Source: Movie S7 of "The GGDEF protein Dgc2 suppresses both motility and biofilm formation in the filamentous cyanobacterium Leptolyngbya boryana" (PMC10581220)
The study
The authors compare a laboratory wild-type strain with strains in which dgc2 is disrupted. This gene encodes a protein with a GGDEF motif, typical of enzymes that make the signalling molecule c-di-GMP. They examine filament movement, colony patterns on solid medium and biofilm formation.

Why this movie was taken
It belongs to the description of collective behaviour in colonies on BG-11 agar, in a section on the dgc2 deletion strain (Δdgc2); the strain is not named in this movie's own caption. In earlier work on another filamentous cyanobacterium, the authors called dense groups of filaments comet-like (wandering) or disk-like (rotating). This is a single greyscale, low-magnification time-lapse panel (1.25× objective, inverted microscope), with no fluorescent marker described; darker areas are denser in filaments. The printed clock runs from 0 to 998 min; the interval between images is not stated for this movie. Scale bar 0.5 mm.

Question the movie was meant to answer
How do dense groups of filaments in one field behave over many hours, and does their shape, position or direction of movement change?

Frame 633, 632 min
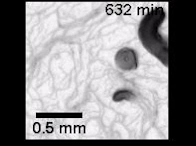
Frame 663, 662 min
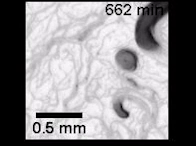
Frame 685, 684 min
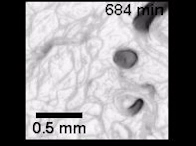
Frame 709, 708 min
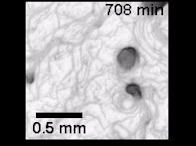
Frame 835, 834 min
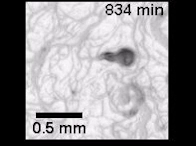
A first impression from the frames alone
Circling comets leave stragglers on closed tracks that can persist as rings. Frames: the lower comet circles from about 632 min, leaves pale concentric tracks by 684-712 min, then spreads out. A loose ring occupies the same place from about 826 to 998 min, with a dense arc circulating at 930-984 min. The released comet likewise leaves pale concentric arcs inside its loop by 960-998 min. The summary says no comet became a lasting disk, but one did leave a lasting ring. Inference: comets may seed rings, and since a ring filled in to make a disk at 84-114 min, comet to ring to disk may be the missing route.

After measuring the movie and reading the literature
One circling filament swarm spread into a ring
A dense group of gliding cyanobacterial filaments circled, stalled, slid back along its own track and spread into a pale ring that lasted to the end of the movie, but most other circling groups left no such ring and no followed ring became a rotating disk.

The count first: only 6 of 49 circling events in the wide-field Movie S3 left a closed track above controls, one of them the event in question, and several of the others are doubtful by eye. Lasting rings are an occasional outcome. Backtracking did not predict them (1 of 6 events, against 5 of 43). And no ring that could be followed from its comet filled in to make a disk (0 of 2).

The first reader's observation itself holds. Filaments of this cyanobacterium glide on agar and follow earlier tracks; dense groups wander (comets) or rotate in place (disks). The lower-right site has no ring from 340 to 580 min. A comet arrives at about 600 min and circles counter-clockwise about 1.4 times, leaving pale tracks. Near 750 min it stalls, then slides back clockwise through about 140 deg, and its dense core has gone by about 820 min. A ring twice as dark as its surroundings remains to the end. A dense arc later moves counter-clockwise, by eye and centroid; the automatic correlation for that period is no better than some controls. The lower-left comet leaves arcs but is still circling at the end.

How the ring arose is inferred. Excess darkness falls little, from 34-38k to 27-36k units, so this comet probably supplied much of the ring. But intensity is not a filament count, darkness rises again after 900 min, and neighbouring tracks touch the ring, so inflow is possible. Whether reversal caused the dispersal was not tested; single filaments are not resolved.

Movie S6C, another site in the same field, shows a similar order and a ring for about 350 min. There most of the darkness leaves (104-108k to 21-35k), so that ring is a remnant, and its direction signal is weak.

The proposed missing route, comet to ring to disk, is not supported. The ring that filled at 84-114 min was present in the first frame, so its origin is unseen. A route from comets to disks is already published for Pseudanabaena, and the source paper describes a hollow orbit shrinking to a disk.

The source paper discusses Movie S7 only for its upper disk, although the ring is visible, unlabelled, in Figs S6E and S9B. It reports that disks turning clockwise collapse, and this comet may be a relative of that. What is left is one measured case, with one weaker companion, of a circling comet that reversed and dispersed into a lasting ring.

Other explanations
1. Stragglers only, as the first reader proposed. Tracks appear while the comet is intact, and S6C fits a remnant. Against, in S7: the comet is not seen leaving and excess darkness stays high. 0.2 as main source in S7.
2. Pre-existing network loop. Loops are common enough that a loose detector returned 28,209 hits. Against: none at this centre at 340-580 min. 0.05.
3. Filaments feeding in from neighbouring tracks. A dense band touches the ring on the right and a thread joins it at the bottom after 960 min; excess darkness rises from 27k to 36k between 900 and 940 min, which fits inflow. 0.35 as a substantial contributor.
4. Failed disk: the cluster turns CW and collapses, as the paper reports for disks. Fits S6C best, where a solid cluster precedes opening. Overlaps with the best explanation. 0.5.
5. Apparent backtracking because the front faded before the rear. The dense band also moves CW continuously in the kymograph from about 765 to 820 min, against this. 0.1.
6. Artefact of drift or duplicated frames: none found, change is local. Below 0.02.

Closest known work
Nearest: PMC8365994 (Pseudanabaena, same group, opened passages). Same: comets entering a circular orbit become rotating disks, filaments follow trails, disks can revert to comets; single filaments reverse, rarely inside dense clusters. Differs: no comet backtracking and dispersing into a ring found in the passages. So comet to disk is published.
PMC10581220 (source, opened passages): same: hollow orbit filling to a disk, direction change before disk collapse, released comet in a closed orbit. Differs: no ring left by a comet described.
PMC4284469 (Phormidium KS, opened passages): rings made by one or a few filaments; no comet.
PMC12956854 (Lyngbya, opened passages): single filaments backtrack along their slime trace.
PMC11578882 (Oscillatoria lutea, opened passages): filaments are not confined to loops, a contrast.
PMC12286601 and PMC2268691: seen in search only, not opened.
Left as new: one measured comet that reversed and dispersed into a lasting ring, with one similar site.

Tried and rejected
A loose ring detector over S3 (28,209 hits, mostly disk edges and network loops) was dropped. Reversal as predictor of a ring: no association, 1 of 6 against 5 of 43. The late ring as the early lower loop persisting: rejected. Handedness: 5 of 22 CCW and 1 of 27 CW events left a ring, too few and noisy, and not claimed. The S6C site fell out of the automated score, probably because a dark disk lay in its window. The circling detector also admits some non-circling cases, and scores rings only 30-130 min after each event, so 6 of 49 is a rough rate. Lower-left polar kymograph is blocked by the scale bar; a masked centroid was used.

